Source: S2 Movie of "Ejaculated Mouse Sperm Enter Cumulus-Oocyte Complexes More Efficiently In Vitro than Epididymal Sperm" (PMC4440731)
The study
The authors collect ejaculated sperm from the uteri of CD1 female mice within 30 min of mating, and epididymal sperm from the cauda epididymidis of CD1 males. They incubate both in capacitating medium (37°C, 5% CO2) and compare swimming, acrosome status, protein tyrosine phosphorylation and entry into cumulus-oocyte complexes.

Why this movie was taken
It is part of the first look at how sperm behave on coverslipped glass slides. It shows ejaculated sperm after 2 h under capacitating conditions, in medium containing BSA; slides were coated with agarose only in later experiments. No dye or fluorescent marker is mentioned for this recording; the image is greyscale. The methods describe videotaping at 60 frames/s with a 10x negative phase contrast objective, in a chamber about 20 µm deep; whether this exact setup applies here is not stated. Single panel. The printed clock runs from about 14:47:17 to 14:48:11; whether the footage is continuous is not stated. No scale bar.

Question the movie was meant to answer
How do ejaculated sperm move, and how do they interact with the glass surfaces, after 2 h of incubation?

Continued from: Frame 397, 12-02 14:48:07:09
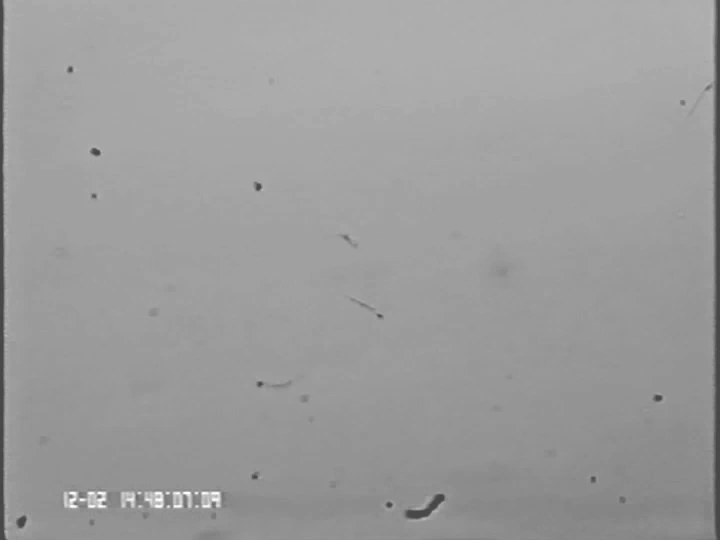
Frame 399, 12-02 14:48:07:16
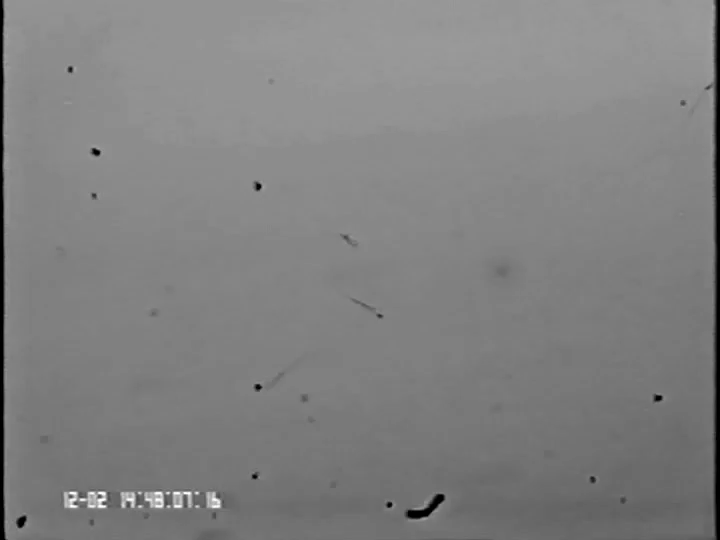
The lower-left sperm reverses its stroke while its head rocks almost in place, so the flagellum is beating rather than drifting. In the first 0.04 s the tail, which had curved gently away to the right, swings upward and bends the opposite way; it then straightens into a line up and right. With the downward sweep just before, this shows a two-way stroke. Dynein sliding has probably switched sides of the axoneme, and the bend then travelled off toward the tip.

The head dips slightly as the tail rises, then partly returns, and looks elongated before becoming compact again, so it has probably tilted or rolled. Such small rocking strengthens the case for a head loosely tethered to glass with a vigorous tail, although a free cell's recoil over 0.07 s could look similar. The tail fades even as the picture's contrast rises, so it is probably fast-moving or out of the focal plane.

The nearby straight-tailed sperm do not change, which still cannot separate sticking from immotility.

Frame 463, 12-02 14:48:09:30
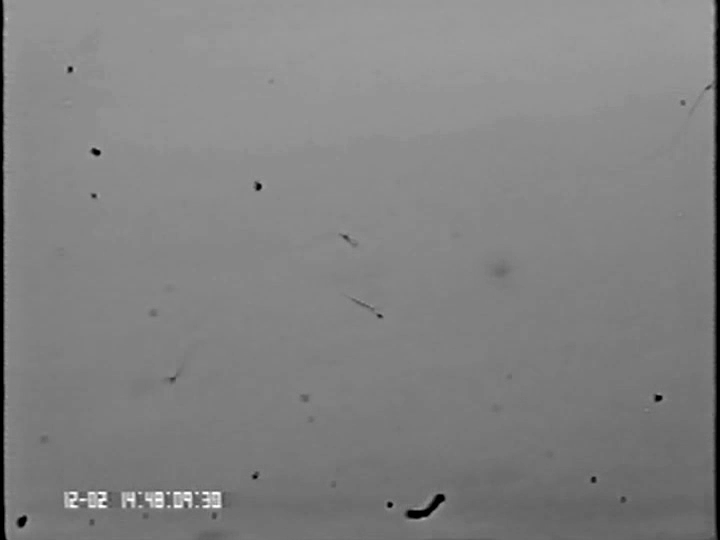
The lower-left sperm hovers, probably with its head loosely held, and then swims off to the left with a strong side-to-side beat. For the first 0.7 s its head stays within about half a visible tail length while the tail beats to both sides. The head then breaks away and swings up and down by about a visible tail length, one full cycle taking 0.25 to 0.4 s. Over the last second the cell also moves left, nearly two visible tail lengths in all, with the tail trailing right and swinging above and below.

The early hovering fits a weak grip on glass followed by release, though the head moves more than a firmly stuck one would, and weak thrust could look similar. Deep alternating bends then throw the head from side to side, which fits hyperactivation; dynein sliding switches sides each half cycle. Unlike the earlier looping cell, successive swings largely cancel, so this sperm keeps one general heading. Its beat is probably less persistently one-sided, perhaps with less calcium bias.

The nearby straight-tailed sperm hold still for 2 s, which rules out slide drift and supports sticking or immotility.

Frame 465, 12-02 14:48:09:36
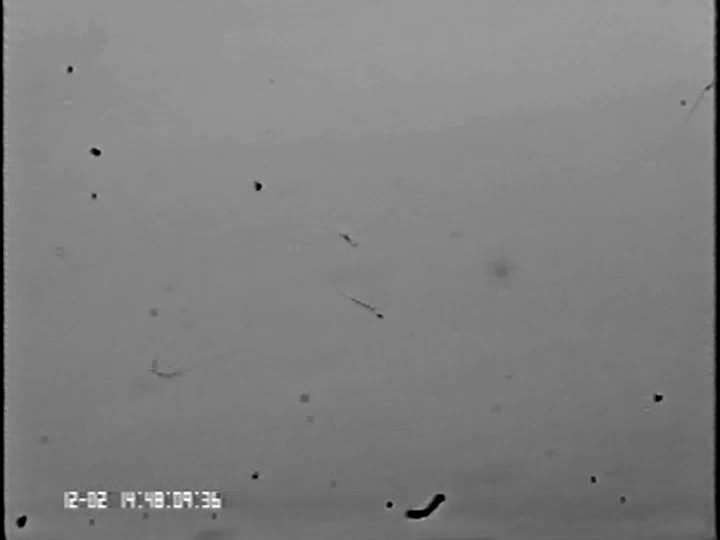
The lower-left sperm pushes forward and then bends sharply near its front, turning its leading part through roughly a right angle. In the first 0.03 s the head moves left and slightly up by about a third of the visible tail length, while the tail swings from up and right to nearly level. In the next 0.03 s the cell becomes a faint hook: a short part, probably the head seen edge-on, points up, and the front of the flagellum curves away to the right.

Dynein sliding concentrated on one side of the axoneme probably made this deep bend, and fluid drag on the tail would turn the free head. It fits the start of the next head swing in the side-to-side beat already under way, and a bend this deep suits hyperactivation, though a single bend cannot show asymmetry. The fading suggests rolling, fast movement or movement in depth, which could exaggerate the angle.

The forward step shows no hold on the glass. The straight-tailed sperm stay still.

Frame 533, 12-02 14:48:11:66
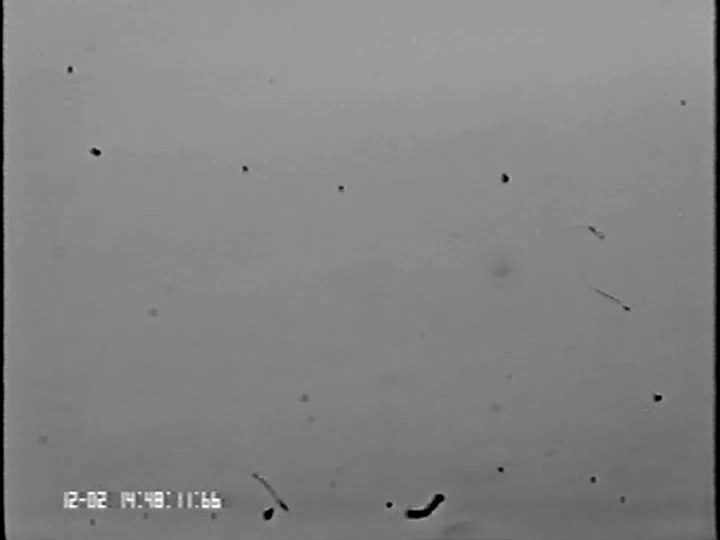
The lower-left sperm makes real headway despite bending deeply, travelling about four visible tail lengths down and left in 2.3 s. The operator carries the slide rightward during this time, but the stuck sperm and dark clump keep their spacing, so they serve as the reference. Against them the swimmer zigzags, because its head is thrown up and then down with every beat, about four cycles a second at mid-interval, while the cell works left and down. After the slide stops, it moves down and slightly right.

The flagellum passes through deep hooks, C-shapes and nearly straight lines in each cycle. Dynein-driven bends swing the cell one way and then the other, so the turns largely cancel rather than close into loops. The beat is therefore probably less persistently one-sided than the looping sperm's, though its large amplitude still fits hyperactivation.

The head does not stay at one point, so no grip on the glass is seen. The cell ends beside the clump, but whether they touch is unclear. The straight-tailed sperm keep their places relative to the clump, consistent with sticking or settling, though their viability stays unknown.

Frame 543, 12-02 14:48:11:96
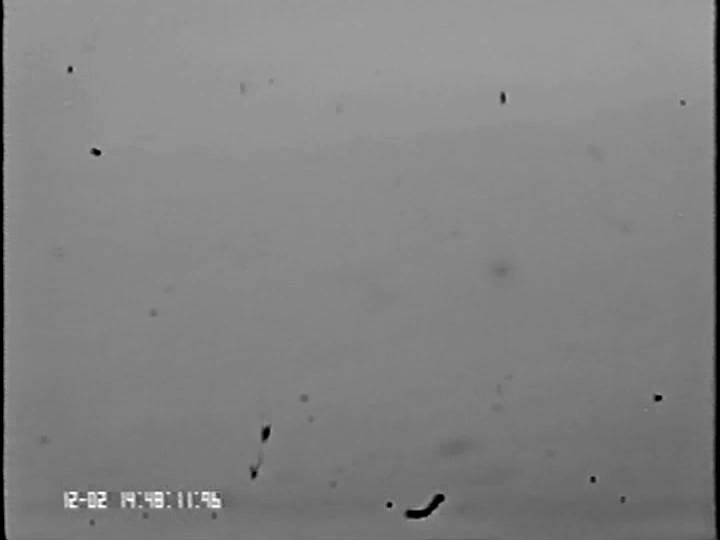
The swimmer is now pivoting beside the dark clump and may be touching it. In 0.3 s the body, at first up and left of the clump with its dense head to the clump's right, forms a hook, straightens out to the right with the dense end outermost, and sweeps clockwise to hang below the clump. Active bending, presumably by dynein, drives a swing this fast and wide.

From about halfway the operator moves the slide upward, and the sperm goes with the clump. That does not show attachment, because the fluid and any free cell in it travel with the slide. The better evidence for contact is that the inner end meets the clump as the cell straightens, and the cell stays close beside it. The dense outer end is probably the head, which would put part of the flagellum against the clump, but the last views are blurred and overlie fixed dirt, so this is uncertain. A close turn by a free cell remains possible, and nothing here shows a grip on bare glass.

The straight-tailed sperm also shift with the slide, and their fading comes from motion blur.

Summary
Capacitating sperm convert dynein-driven microtubule sliding into flagellar bends. From other work, CatSper calcium entry supports the large, asymmetric beat of hyperactivation (PMC8147001). This movie samples three clips, probably of different fields.

At 14:47:17–22, one sperm beats with wide head swings, at first about 2.6 a second, then almost on the spot; a neighbour's head stays fixed. At 14:47:43–51, another alternates between free clockwise looping, one circuit taking about a second, and being held by one end, probably its head, while its tail sweeps around it. Clear holds last about 0.2 to 0.9 s and, once the slide is still, fill about half its tracked time. At 14:48:07–11, a third sperm hovers for about 0.7 s, breaks away, and zigzags about four visible tail lengths in 2.3 s, its head thrown to each side about four times a second; it ends beside a clump.

Nearby straight-tailed sperm kept their positions on the slide and are probably stuck, settled or immotile. Calcium, capacitation and acrosome status were not measured.

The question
After 2 h, the three followed motile sperm swim with vigorous, deep, two-sided but probably uneven bending that fits hyperactivation, and at least one sticks to the glass intermittently. The looping sperm's holds (14:47:45, 14:47:47, 14:48:48 to 14:48:51 on a clock reading of 14:47) are the clearest: the head stayed within about a third of a body length for up to 0.9 s while the tail kept beating, then let go. Free ejaculated sperm in the study's hyperactivation movie did not hold still that long when tracked the same way. The first and third sperm also linger, but less tightly. No beating sperm here stayed attached throughout its clip. In the study's recording of ejaculated sperm from about 2.5 h earlier by the printed clock, several beat with their heads stuck for seconds, so grip may weaken with time; few cells and selected fields prevent a measured change. Several straight-tailed sperm stayed fixed, but sticking cannot be separated from death or immotility.

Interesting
1. The second sperm turned clockwise, as displayed, both when looping free and when pivoting on its held head. A persistent bias in its own beat would explain both better than steering by a surface. Clockwise paths are typical of mouse sperm and are lost without CatSper (PMC9502204). I am fairly sure of the turning, unsure of the cause, and cannot see which side bends relative to the hook. High-magnification, high-speed imaging with a calcium dye would test it.

2. Held heads were released within a second. Deep hyperactivated bends may pull them off; in pigs, inducing hyperactivation releases sperm from oviduct glycans (PMC9019019). The holds are clear, but their release has no visible cause. Comparing hold times with and without a CatSper blocker, on glass and on agarose, would test it.

3. One sperm looped while another zigzagged forward. They may differ in calcium level, capacitation stage or beat symmetry, but these are two cells watched briefly. Tracking many sperm for minutes with calcium imaging, and adding a viability dye for the straight-tailed ones, would show whether these are stable types or passing states.

